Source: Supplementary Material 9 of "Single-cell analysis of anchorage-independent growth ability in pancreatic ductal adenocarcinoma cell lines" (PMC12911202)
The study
The authors place single cells from eight human pancreatic ductal adenocarcinoma lines (five epithelial-type, three mesenchymal-type) in low-attachment microwells, film them, and compare how the lines behave without a surface to attach to.

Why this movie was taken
It appears to be one of the time-lapse recordings of one line. The caption and frames do not name the line; file order suggests a mesenchymal-type line (KP4, PANC-1 or MIA PaCa-2), but this is unsure. The view is a single greyscale transmitted-light panel; no fluorescent marker is described. The hexagonal compartments are the microwells, stated as 50 µm in diameter and depth, coated with MPC polymer to prevent attachment, with holes at the bottom for draining medium during seeding. Wells share medium, but their walls separate the cells. Not every well holds a cell. 10x objective, one image every 15 min; the paper states 60 h, the printed clock runs from 0h00m to 61h00m. No scale bar.

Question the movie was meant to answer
Does a single cell kept without attachment change in number over the recording, and do cells in different wells differ?

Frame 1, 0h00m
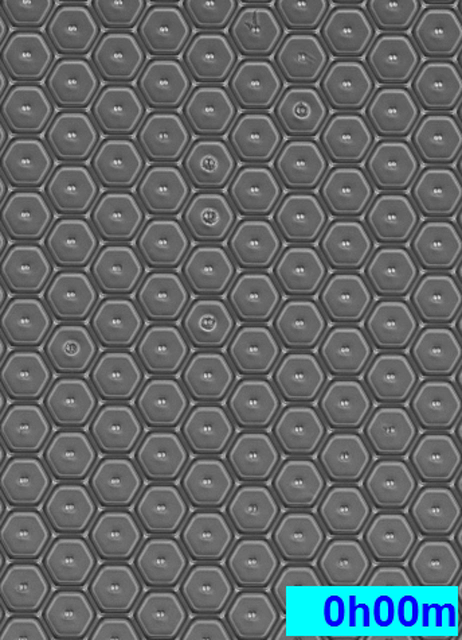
Each occupied well holds a pancreatic cancer cell that has lost its substrate. In attached epithelial and mesenchymal cells, integrins gripping matrix signal through FAK and Src to ERK and AKT, which supports cyclin D1 expression, entry into S phase and survival. Without that grip, normal epithelial cells typically arrest in G1 or die by anoikis. Carcinoma cells often escape, and in pancreatic lines mutant KRAS, which most carry, probably supplies part of the missing signal. The MPC polymer resists protein adsorption, so integrins have little to hold, and the walls deny each cell neighbours to cadhere to, although secreted factors can still pass through the shared medium. The recording therefore asks whether a lone cell can grow and divide on its own internal drive.

At the start, five wells clearly hold one cell each, and most others show only the paired bright spots of the drain holes, which also show through the cells. All five cells are round, with a refractile rim and no spreading or protrusions, as expected when cortical tension is unopposed by adhesion. They span roughly two fifths of the well, which at the stated well size is about 20 µm. Roundness here cannot distinguish interphase from mitosis, and one image cannot establish viability; intact outlines merely fit living cells.

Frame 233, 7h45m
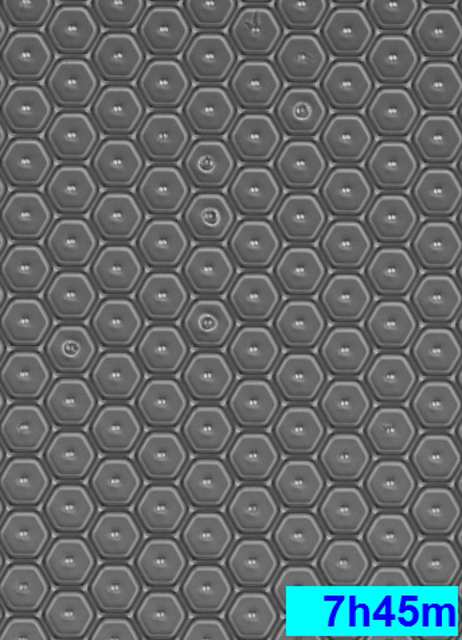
All five cells stay single and keep an intact, refractile outline through nearly eight hours without anchorage: none divides, fragments or collapses. They shift slightly within their wells, and their outlines are at times a little uneven, as in the cell nearest the top around 6h15m, which is round again by 7h45m. This probably reflects actomyosin pulling on a cortex that has no adhesions to hold it, perhaps with small blebs, but passive rolling could also contribute, and a spell of softer focus makes finer changes in rim or texture unreliable.

The lack of division does not yet show G1 arrest. Pancreatic cancer lines commonly take about a day or more per cycle, so five unsynchronised cells could easily pass this interval without a mitosis, especially if they are recovering from detachment. Nor does survival so far establish resistance to anoikis, which in sensitive epithelial cells often takes many hours to become visible.

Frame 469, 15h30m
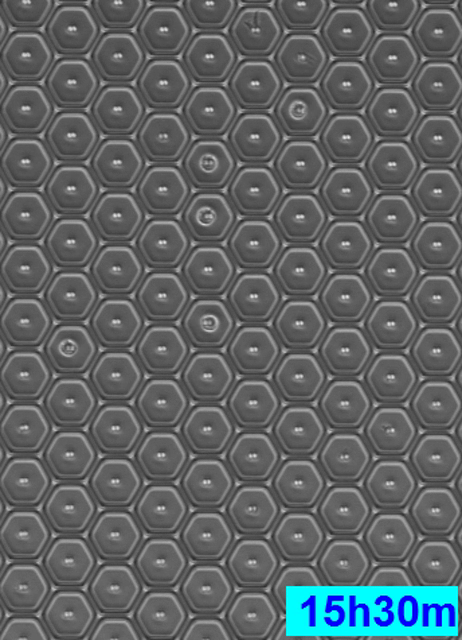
All five cells remain single and intact after fifteen and a half hours without anchorage; none completes a division, fragments or shrinks away. In other work, sensitive epithelial cells such as MDCK often show substantial anoikis within roughly this time, so five intact cells make rapid detachment-induced death less likely here. They do not prove viability, because a dead cell can keep its outline for hours.

The cells still shift back and forth by a fraction of their diameter. The middle cell of the three in one column, for example, moves from one side of its drain hole to the other, and none spreads or settles against a wall, which fits a polymer surface that offers integrins no lasting grip. Their rims vary slightly without a trend, perhaps from cortical contractility, though rolling or drift would look similar.

No clear enlargement is visible. Slow cycling, delayed recovery and G1 arrest all remain possible, since less than a typical full cycle has passed.

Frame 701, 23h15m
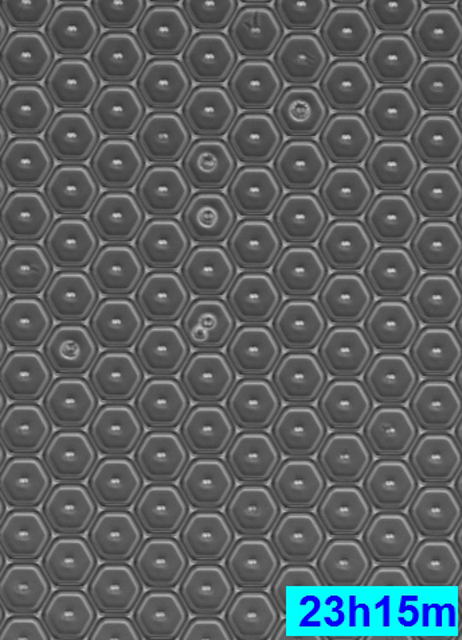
The lowest of the three cells in the column divides without anchorage: it is round at 18h15m, and by 18h30m a furrow has pinched it into two lobes. One lobe stretches out at 18h45m, as pressure can push the cell poles outward during furrowing, and both are round by 19h15m. Two similar, smaller bodies with intact rims persist for about four hours, which favours mitosis over blebbing or apoptotic fragmentation. Each is roughly three quarters to four fifths of the mother's width, about what halving her volume predicts. Her actomyosin ring evidently furrowed the cell without traction from a substrate.

The daughters turn around each other but stay together, perhaps held by an uncut midbody bridge or by cadherins, though confinement alone could keep them close. In other work, fibroblast-like cells in suspension can stall just before abscission as two lobes joined by a midbody (PMC3741384), so complete separation cannot be assumed here.

This division does not yet prove anchorage-independent entry into S phase, because the mother may have passed the G1 restriction point before seeding. A second division would be stronger evidence. The other four cells remain single and intact, so the wells now differ, possibly only through cell-cycle phase at seeding.

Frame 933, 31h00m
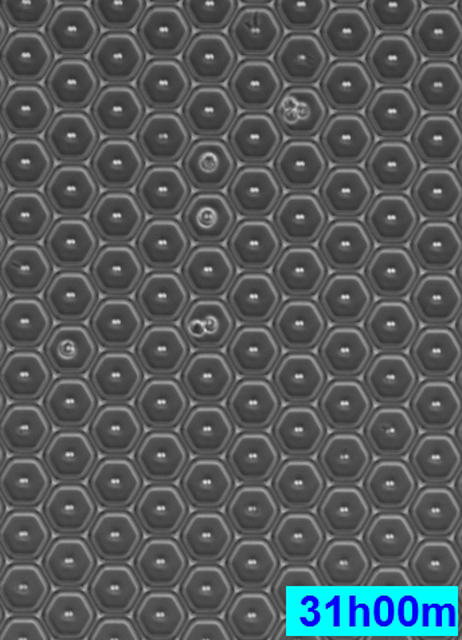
The cell nearest the top divides without anchorage directly into three: it is single and round at 23h45m, and by 24h00m three lobes have pulled apart, rounding up by 24h15m. Two successive cell cycles cannot fit into a quarter of an hour, so a tripolar mitosis is by far the likeliest explanation. Extra centrosomes, common in aneuploid carcinoma cells, could build a three-poled spindle that directs furrows between all the poles. In other work, integrin-based adhesion through retraction fibres helps cancer cells cluster extra centrosomes into two poles (PMC12121739), so detachment may have favoured this outcome, though one event cannot show that.

The three bodies are similar in size, each about two thirds of the mother's width, as splitting her volume in three predicts. They keep intact rims to 31h00m, which argues against apoptotic fragmentation, and three bodies show each time the cluster reorients, so a fourth hidden beneath is unlikely. Such daughters would probably inherit unbalanced chromosomes, so a higher count need not mean lasting growth.

The earlier pair keeps turning without dividing again, and the other three cells remain single and intact.

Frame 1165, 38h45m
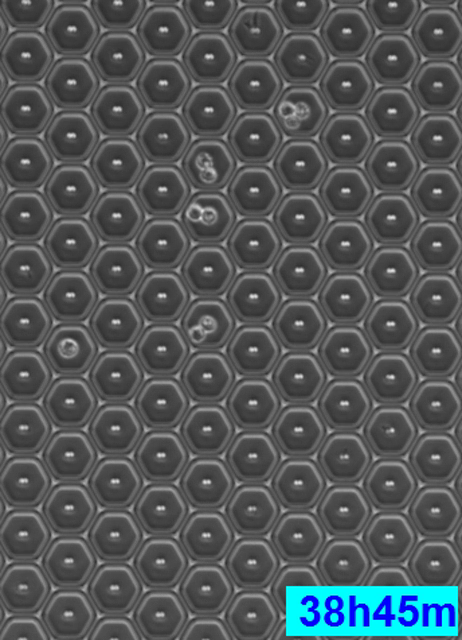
Two more cells divide without anchorage, the upper and middle cells of the column. The upper is single at 35h30m and has cleaved by 35h45m. The middle one is single but slightly oval at 36h00m, an irregular cluster of lobes at 36h15m, and two rounded bodies by 36h30m. Recovery within a quarter of an hour fits cytokinetic blebbing, in which cortical pressure pushes out membrane away from the contracting furrow, better than apoptosis. A multipolar division whose extra lobe fused back remains possible. Both pairs persist to 38h45m.

Both mothers had grown in suspension: by the hours before cleavage they were about an eighth wider than at 8 to 10 hours, which for a sphere means roughly 40% more volume. S, G2 and mitosis together usually take about half a day, so cells dividing some 36 hours into the recording probably also entered S phase in suspension, unless S or G2 was greatly prolonged. Their half-hour separation may be chance.

The earlier pair and trio gain no cells, and the outlying fifth cell stays single and intact. Four of five founders have now divided, once each.

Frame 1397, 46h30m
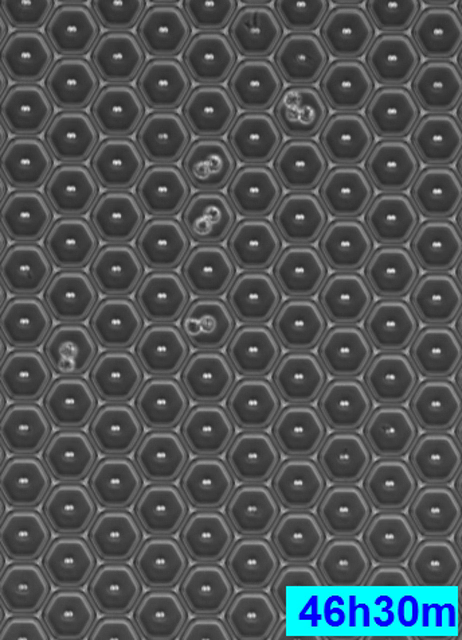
The last undivided founder, the outlying fifth cell, divides without anchorage: it is single and round at 43h30m, two stretched, irregular lobes at 43h45m, and two similar rounded bodies by 44h15m that persist to 46h30m. The early irregularity was therefore passing, as polar stretching and blebbing during furrowing would be, and the cleavage looks two-way. Having survived more than 43 hours in suspension and widened by about an eighth before dividing, the cell probably grew and passed the G1 restriction point there, though a long G2 or mitotic delay could also postpone division.

All five founders have now divided once, giving about eleven bodies, so the wells have differed mainly in when division came and in the three-way outcome. The spread from about 18 to 44 hours fits unsynchronised cycles plus variable recovery from detachment.

No daughter has divided again. The earliest pair is about 28 hours old, still within one cycle for many pancreatic lines, so arrest cannot be inferred. The clusters reorient repeatedly without separating, and none visibly fragments.

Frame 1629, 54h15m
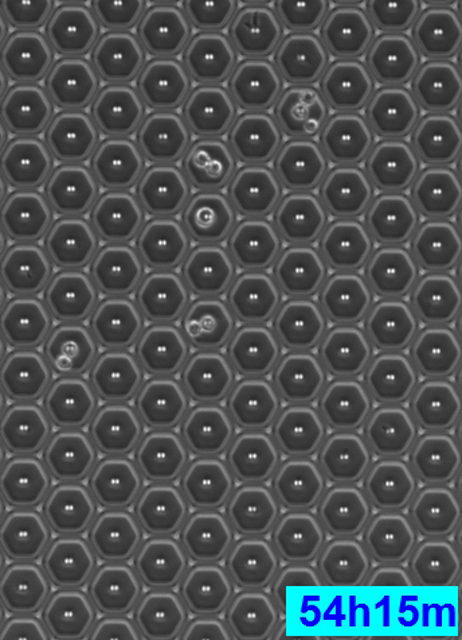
The middle cell of the column loses its two-cell form abruptly. After nearly thirteen hours as a pair, two bodies with a sharp boundary still touch at 49h15m; at 49h30m one smooth, elongated outline without a neck replaces them, and by 49h45m the cell is round and stays so to 54h15m. It is about a quarter wider than one daughter and close to the mother's width, as recombining the volumes predicts. The bridge probably never underwent abscission and reopened, so the furrow regressed, leaving a binucleate cell. In other work, cells stalled in suspension before abscission sometimes lose the constriction and become binucleate, there after re-attachment (PMC3741384). Fusion of finished daughters would look similar. Entosis could explain the inner rim seen at 53h00m, but the neckless outline and a merger within half an hour fit it less well; engulfment takes about 30 to 60 minutes elsewhere (PMC10190626). Vertical stacking would not give that outline.

The trio opens from a triangle into a chain, and from 49h30m its smallest body, about four fifths of its sisters' width, often sits clear of them, so it has probably completed abscission and is no longer tightly adhered. No daughter has divided again; the earliest pair, nearly 36 hours old, is cycling slowly or paused.

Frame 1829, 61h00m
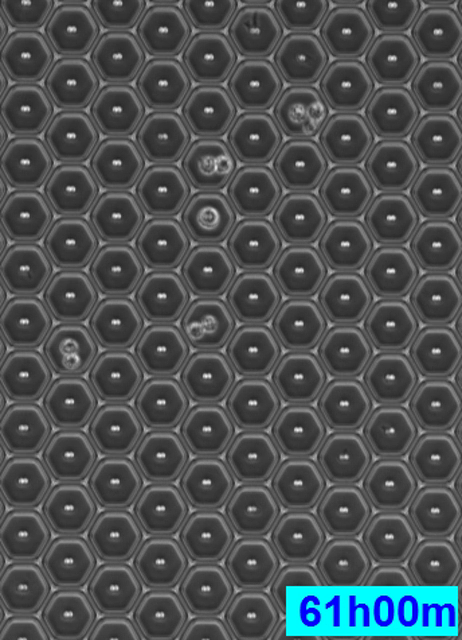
The five founders' progeny keep intact outlines without anchorage to the end, but none enters a second division. The earliest pair is now about 42 hours old, and the trio about 37. The earliest pair's bodies have scarcely enlarged in that time, so cell growth seems to have slowed along with division. That suggests slowed cycling or G1 arrest, perhaps because weak integrin signalling limits cyclin D1, and in the trio also because of unbalanced chromosomes. The two younger pairs, about 25 and 17 hours old, are too young to judge.

The middle cell of the column stays single and round, now for just over eleven hours, while the other pairs keep reorienting. Persistent vertical stacking is therefore unlikely, and furrow regression remains the best explanation. Its inner ring keeps entosis possible, though softer focus could exaggerate it.

The trio's outlying body, still apart at 58h00m, is back in a compact cluster by 58h30m, so its earlier gap did not show lasting loss of adhesion, though crowding in the well could also bring it back.

Five single cells end as about ten bodies: three pairs, one trio and one single cell. Lone cells can divide unattached, but sustained colony growth is not shown.

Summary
Pancreatic cancer cells in these wells have no surface for their integrins to grip, so they must survive and cycle on internal drive, probably helped by mutant KRAS, and on factors in the shared medium. All five single founders stay round and intact through 15h30m, which argues against rapid anoikis. They then enlarge by about 6 to 14% in width before dividing, so they grow in suspension. Each cleaves, or begins to, without anchorage: the lowest of the column at about 18h30m, the top cell into three at about 24h00m, the upper column cell at about 35h45m, the middle one between 36h00m and 36h30m, and the outlying cell at about 43h45m. The later divisions probably followed S-phase entry in suspension. The middle cell's pair becomes one body between 49h15m and 49h45m and stays so, most likely because its furrow regressed. The other pairs turn but remain together, perhaps held by cadherins, uncut bridges or confinement; one body of the trio sits apart at times from about 49h30m to 58h00m, then rejoins the cluster. No second division is seen by 61h00m, and no cell visibly fragments.

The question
Yes: single cells without attachment can change in number, and wells differ. Five founders become about ten bodies: three pairs, one trio and one well that returns to a single body. Wells differ in timing (about 18 to 44 hours) and outcome. The frames at 0h00m and 15h30m show single cells, 31h00m shows the first pair and the trio, 46h30m shows four pairs and the trio, and 61h00m shows the final state.

The movie answers clearly that numbers change in these wells, but only partly whether growth is anchorage-independent. Each founder cleaves at most once, five cells are few, viability is untested, and no attached control is shown.

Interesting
1. The top founder divides into three between two images 15 minutes apart. Extra centrosomes that failed to cluster without adhesive tension could build a tripolar spindle. In another recording from this study, a second lone cell also becomes three between 9h00m and 9h15m, so this is not unique. I am confident of three bodies, less so of the cause. Labelled centrin, tubulin and histone H2B, compared in attached and suspended cells, would test it.

2. The middle cell's two bodies merge within half an hour, after nearly thirteen hours as a pair, through one smooth outline without a neck. Furrow regression, leaving a binucleate cell, is likeliest; fusion would look similar, and entosis could explain the inner ring but fits the shape less well. My confidence is moderate. Membrane and H2B labels with confocal stacks would separate two nuclei in one cytoplasm from a cell inside a cell; ROCK inhibition perturbs both, so it would not.

3. The earliest pair does not divide again in about 42 hours and scarcely enlarges, nor does the trio divide in about 37. Detachment may slow or arrest the next G1, with chromosome imbalance adding to this in the trio. The wells do not forbid it: in another recording a pair gains bodies at about 54 hours, though its line may differ. My confidence is low without this line's attached cycle time. A FUCCI or CDK2 reporter, longer filming and transfer of daughters to an adhesive surface would test it.

